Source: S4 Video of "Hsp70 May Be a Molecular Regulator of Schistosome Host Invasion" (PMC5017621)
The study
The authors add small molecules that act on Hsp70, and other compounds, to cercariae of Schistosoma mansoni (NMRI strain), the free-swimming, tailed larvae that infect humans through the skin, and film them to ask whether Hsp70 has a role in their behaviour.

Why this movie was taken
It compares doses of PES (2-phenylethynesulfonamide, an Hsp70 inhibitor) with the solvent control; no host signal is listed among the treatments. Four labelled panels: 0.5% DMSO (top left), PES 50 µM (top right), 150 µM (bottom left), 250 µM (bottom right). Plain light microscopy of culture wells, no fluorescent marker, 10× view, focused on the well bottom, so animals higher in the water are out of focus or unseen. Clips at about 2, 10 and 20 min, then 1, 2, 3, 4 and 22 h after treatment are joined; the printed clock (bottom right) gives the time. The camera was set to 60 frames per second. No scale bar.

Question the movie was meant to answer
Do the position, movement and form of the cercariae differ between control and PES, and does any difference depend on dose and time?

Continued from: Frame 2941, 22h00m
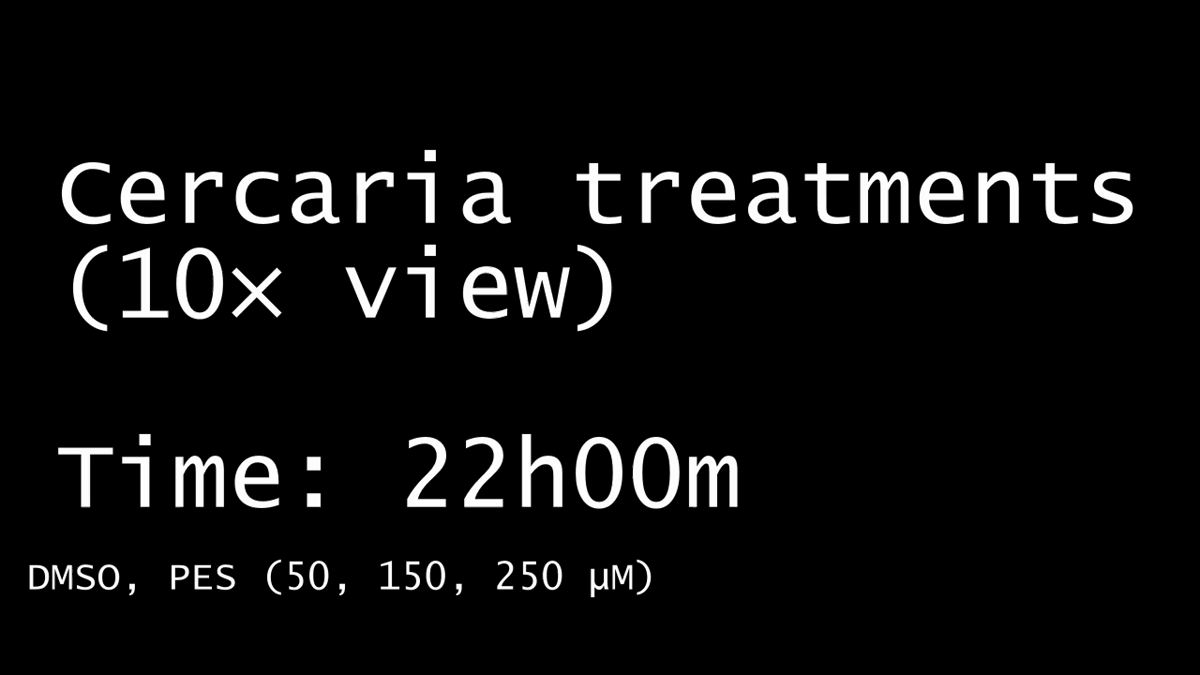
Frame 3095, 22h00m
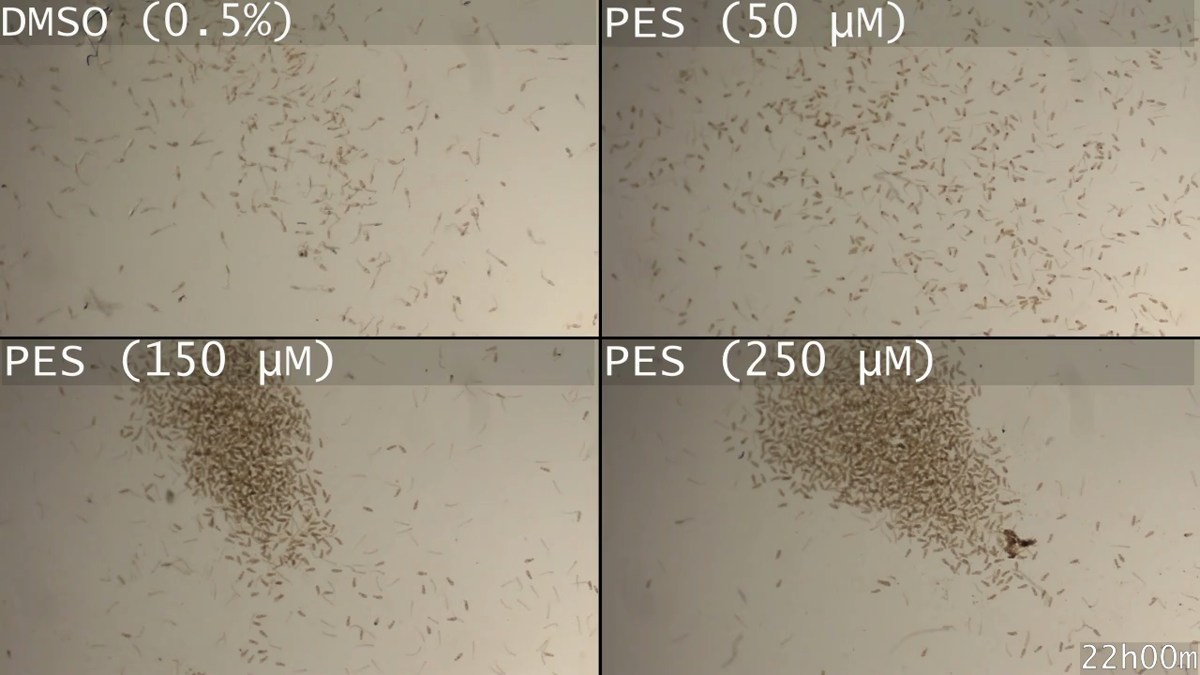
By 22 hours tail loss has become widespread among the PES larvae and now reaches the lowest dose. At 150 and 250 µM nearly all the larvae are short, separate bodies packed into dense crowds, while pale, slender threads with no body attached lie mostly in the sparser surroundings, good evidence of detached tails. At 50 µM many larvae are also short bodies with threads between them, though some keep tails. That dose was therefore slow rather than below threshold for tail loss, correcting my 4-hour view that it spared the tailed state.

DMSO larvae near the bottom are about twice as many as at 4 hours, though no more than at 3 hours, so ageing is only one possible reason. A few control bodies look short, but most still carry tails, so age alone does not explain the treated wells.

The high-dose bodies keep distinct outlines without obvious disintegration, which fits partial transformation but also intact dead larvae. Only a small dark clump remains visible at 250 µM, so the earlier mass has mostly come apart or been moved out of view. Movement cannot be judged yet.

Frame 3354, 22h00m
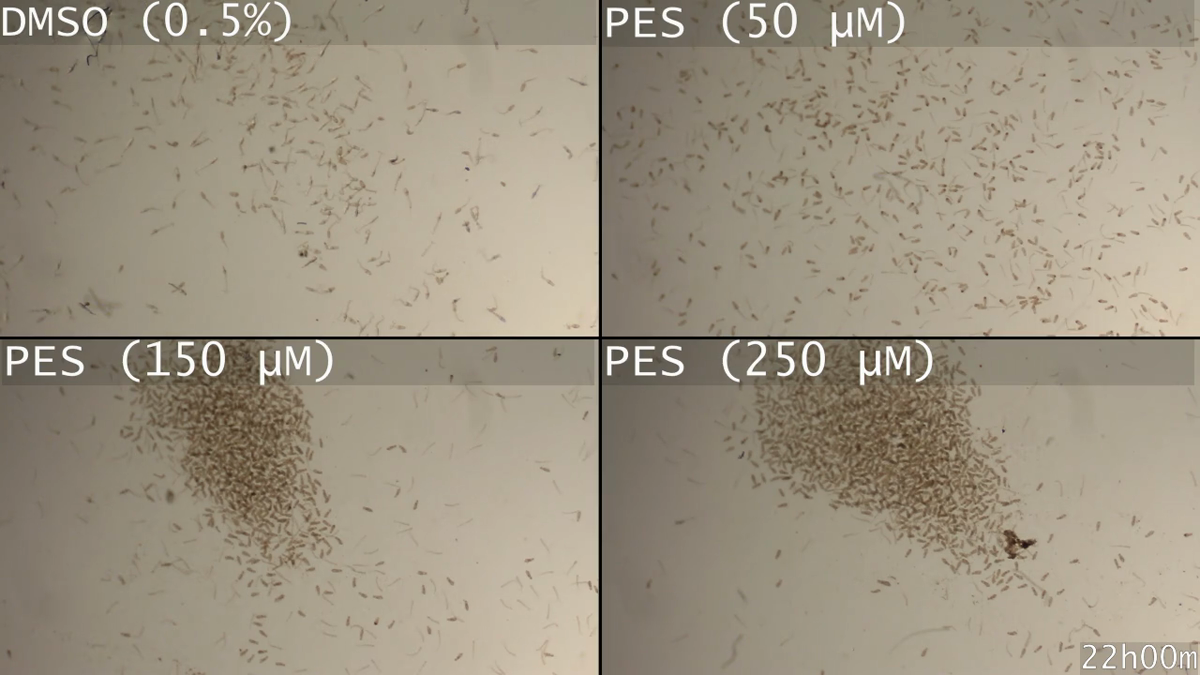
Only the control larvae still move at 22 hours. Over about four seconds, roughly a quarter of the DMSO larvae shift or change heading and bend while the rest stay put, so this population has slowed since 4 hours without losing its swimming muscle. In all three PES wells the bodies keep their places and angles one for one, and crowd outlines and loose threads hold still. The 50 µM larvae are as motionless as those at the higher doses, including the ones that keep tails, so the lowest dose has lost all the visible mobility it had at 4 hours.

Stillness in tailed larvae shows that losing the tail is not the only cause. A healthy tailless body would also be expected to stretch and contract. Stillness therefore favours toxicity, exhaustion or arrested transformation over vigorous development, though slow movements could be missed and death is unproven. Overall, PES brought larvae down within minutes, then caused abnormal bending, tail loss and stillness, with higher doses acting sooner. That fits cumulative disruption, but does not establish Hsp70 as the target.

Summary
Schistosome cercariae live on stored glycogen and use a muscular forked tail to alternate swimming bursts with passive pauses, which keeps many up in the water. With DMSO, larvae near the bottom were mostly straight and tailed, mixing rest with swimming through 4 h. Their number varied, peaking at 3 h, and by 22 h most rested but about a quarter still moved within four seconds.

PES disturbed this pattern in stages. Within 2 min more larvae lay on the bottom at 150 and especially 250 µM, and by 20 min both wells held dense crowds of bent larvae that hardly ever paused. From 1 h the 250 µM larvae formed a bound mass and travelled little. By 2 h their movement was fading, while 150 µM larvae writhed in place. By 3 h many larvae at both doses were short bodies, probably tailless, and most lay still; by 4 h nearly all did. At 50 µM, larvae gathered on the bottom by 20 min and rested less than controls at 10 min to 1 h and at 3 h, yet stayed mostly straight to 2 h, and tailed and mobile to 4 h. By 22 h many had lost tails and none visibly moved. PES probably disrupts motor control first, then motility and body–tail integrity.

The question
Yes: position, movement and form all differ from control, with dose and time. Settling is graded at 2–20 min. Bending is clear at 150 and 250 µM by 20 min, while 50 µM larvae remain mostly straight at 2 h. Travel is lost by 1 h at 250 µM and 2 h at 150 µM. Tail loss and stillness are clear by 3 h at both high doses and by 22 h at 50 µM. The movie answers clearly for these wells, but only partly overall. It shows one well per dose, loading, handling or a shifted view may contribute, and swimmers above the focal plane are missed. Other films of this study repeat the crowding, clumping and tail loss at 250 µM. The movie cannot establish Hsp70 as the target or prove death: PES binds human Hsp70 cysteines (PMC7948744), but in another test it acted in an unspecific, detergent-like way (PMC3827032).

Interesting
1. Restlessness and settling separate from bending: 50 µM larvae settle and give up resting by 10–20 min but remain straight for hours. The switch between pausing and swimming may be more PES-sensitive than posture, perhaps through different neural control. Moderately sure. Track larvae in tall chambers from the side, with high-speed imaging of tail beats across finer doses.

2. Tails separate without a listed host signal, leaving short bodies and loose threads, and at 150 µM this appears within the same unfilmed hour in which movement collapses. It could be partial transformation or damage at the body–tail junction. Tailed 50 µM larvae are also still at 22 h, so losing the tail is not what stops them. Fairly sure of tail loss, unsure of its cause. Test water tolerance, surface-coat loss, gland emptying, viability dyes and later survival in culture, and compare with an inactive PES analogue or a different Hsp70 inhibitor.

3. Larvae at 250 µM bind into a compact mass from 1 h, yet at 22 h only a small dark clump is in view. A closer film of this dose shows bodies packed inward with tails radiating free, which favours sticky bodies, perhaps gland mucus, over hooked tails. Low to moderate confidence; handling could have gathered or broken the mass, and clumps at this dose are still visible at 24 h in another film. Film continuously without disturbance, stain mucus with lectins, and test larvae whose tails have been removed mechanically.

